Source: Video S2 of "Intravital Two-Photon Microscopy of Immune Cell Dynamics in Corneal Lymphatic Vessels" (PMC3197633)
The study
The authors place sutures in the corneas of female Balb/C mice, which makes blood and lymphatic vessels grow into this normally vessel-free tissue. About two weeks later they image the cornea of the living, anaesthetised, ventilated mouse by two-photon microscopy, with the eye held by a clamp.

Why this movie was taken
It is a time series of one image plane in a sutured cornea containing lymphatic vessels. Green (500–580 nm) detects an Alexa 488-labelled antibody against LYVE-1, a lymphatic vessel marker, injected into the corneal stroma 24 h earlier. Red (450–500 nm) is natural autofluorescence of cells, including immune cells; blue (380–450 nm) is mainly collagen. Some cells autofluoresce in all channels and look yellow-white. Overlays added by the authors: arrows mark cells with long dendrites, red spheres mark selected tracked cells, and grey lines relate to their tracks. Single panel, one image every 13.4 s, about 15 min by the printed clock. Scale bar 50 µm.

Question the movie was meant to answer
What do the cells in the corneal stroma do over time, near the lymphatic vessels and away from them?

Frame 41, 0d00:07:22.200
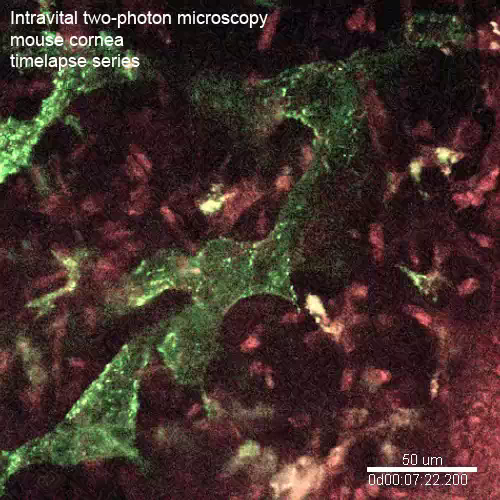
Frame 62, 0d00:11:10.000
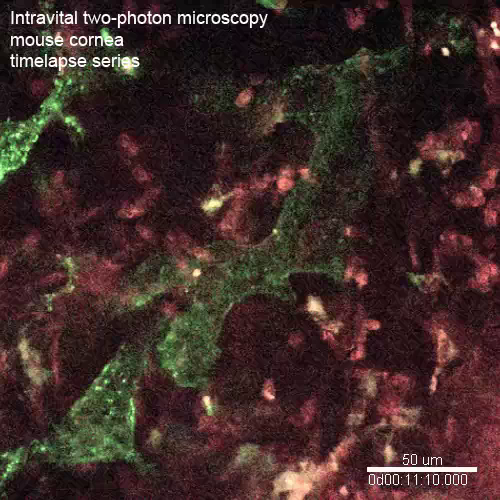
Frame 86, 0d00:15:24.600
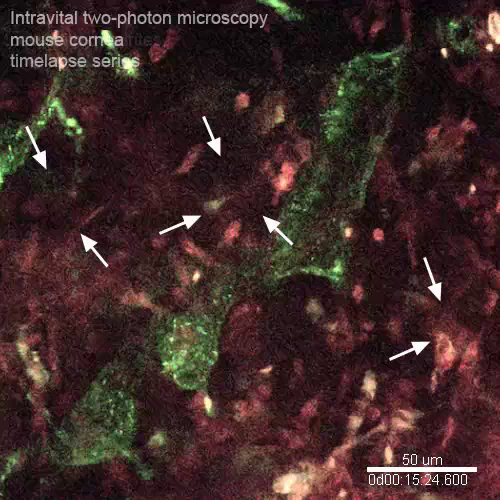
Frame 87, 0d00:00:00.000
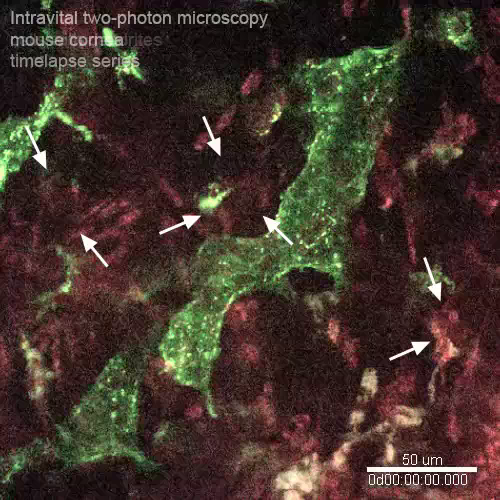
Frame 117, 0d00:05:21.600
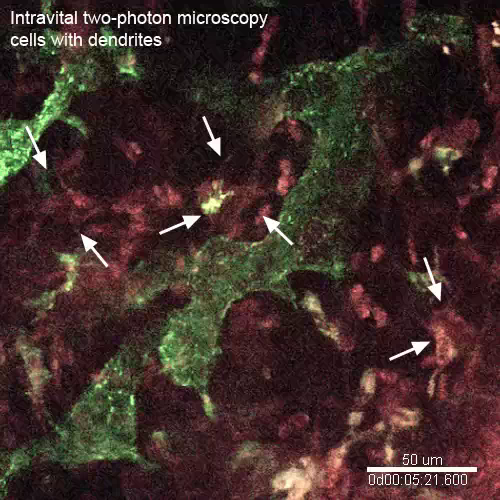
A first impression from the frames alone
Possible cell inside the lymphatic bulge, still visible after the focal plane changes. Seen: an autofluorescent patch about the size of a small crawler lies within the LYVE-1 outline of the bulge at 14:17. It is still there at 14:31-14:44 and again at 15:24, when LYVE-1 puncta ring it. The trunk's LYVE-1 pattern changes greatly over the same interval, so the optical section moved. Inference: a cell lying only above or below the vessel would probably blur or vanish during that shift, so persistence modestly favours a cell in the lumen or within the wall. The patch is not evident in the bulge at 13:10-13:37, so it may have arrived late or come into focus. No crossing of the wall is seen. It is the best candidate for a cell in the lymphatic, since none of the tracked cells demonstrably enters.

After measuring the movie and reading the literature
A crawling cell moves onto a lymphatic bulge
In the last three minutes of the movie one autofluorescent, presumed immune cell that had waited beside a lymphatic vessel moves across the vessel's outline into the area of a bulge, but a single image plane cannot tell whether it went inside or crawled over or under it.

Entry into the vessel is not shown. It would need a z-stack, and this movie is one plane. What is shown concerns one cell in one movie.

The first reader saw a reddish patch inside the lower bulge of the central lymphatic at the end of Video S2. It is real. The file replays one 70-image series four times, so I averaged the encodings and measured red beyond what the LYVE-1 signal predicts. The patch is absent for 13 minutes, appears at 13:24, and exceeds every comparison disc in the bulge in 10 of the last 10 images.

It is not merely uncovered by refocusing. The plane moves, mainly after 14:18, but earlier images with the most similar vessel pattern lack the patch, and it is already moving before then. The final image has no good match.

Its likely origin is new. A red cell sits in the dark cleft beside the bulge from 9:36 to 12:57. It stretches to the vessel edge, the cleft empties, and signal appears at the rim and then inside the outline, about 14 µm in 2.5 minutes. The first reader reported no crossing; in projection there is one. Against this, total signal more than halves at about 13:11 before recovering. Most of 67 other cells do not dip then, so this cell may have changed depth, or two cells may have swapped.

Did it go in? The reader's argument, that persistence through the focus shift favours a luminal cell, fails its control: 47 of 57 blobs away from LYVE-1 persist as well. There is no dark rim. The edge where it crosses is no richer in LYVE-1 than the rest of the outline, unlike the paper's 'presumed gate', and green at the patch, corrected for the cell's own colour, drifts from slightly high to slightly low within the background scatter. Two cells tracked by the authors cross the trunk's outline and come out beyond it, so overlap in one plane is weak evidence. For entry: the cell elongates, moves inward and stays, with timing inside the published range. I put entry at about 40% and passage over or under at about 45%.

The source paper reports this class of event, seven cells in three unnamed series, shown in Video S3 and Fig 4. It uses Video S2 for stromal migration and does not mark this cell, though it could be among the seven. Skin studies describe cells inside and leaving lymphatic capillaries. At best this is one more example of a known process.

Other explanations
1. Cell crawls over or under the bulge, outside the wall: about 45%, slightly ahead of entry. For: two cells tracked by the authors in this movie cross the LYVE-1 band at the top of the trunk in projection and come out beyond it (by eye); the caption says cells move around vessels; the t59 dip may be a change of depth. Against: it does not emerge, but the movie ends about 1-2 min later.
2. Two cells, one sinking from the plane and another rising into it: about 12%. For: the t59 dip is not shared by most of 67 other blobs. Against: continuous peaks and complementary signal transfer.
3. Fixed endothelial autofluorescence exposed by the focus shift: about 2%. Against: absent at best-matched earlier depths, and already moving at t60-64 before the main shift. The final frame has no good match.
4. Noise or compression: about 1%. Against: above every comparison disc at 10 of 10 points.

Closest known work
Nearest: PMC3197633 (opened): same tissue, label and event type, a cell crossing a LYVE-1-bright gate in one plane. What is left as new is only this one unannotated cell in Video S2, and without a bright gate. PMC8306557 (opened in passages): review by the same group citing that result. PMC6440485 (opened in passages): inflamed mouse ear skin, DCs and T cells migrate and arrest inside lymphatic capillaries, T cells exit in about 2-5 min; other tissue, exit not entry. PMC11294460 (abstract only): dendritic cells enter at lymphatic multicellular junctions in dermal explants. PMC8161367 (abstract only): review of leukocyte entry and crawling in afferent lymphatics.

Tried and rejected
LYVE-1 'gate' at the crossing: rejected on check; the edge there is unremarkable among 24 rays, although along the path alone it looked bright. Replays as repeats: rejected. Persistence through the focus shift as evidence for a luminal place: rejected; t64 to t68, 47 of 57 red blobs in surroundings without LYVE-1 and 10 of 10 in LYVE-1-positive surroundings persist (random starts 41%); with a tighter search to t69, 38 of 57 and 7 of 10 (random 27%). n = 10 is too few to separate the groups. Dark rim: none resolved. LYVE-1 puncta ringing the patch: puncta cover the whole bulge in these frames. Green displacement: changes sign over time, about 1 SD either way. A dark LYVE-1-ringed hole near (193,375) at t65-69 may be lumen but is about 20 µm away and does not place the cell.

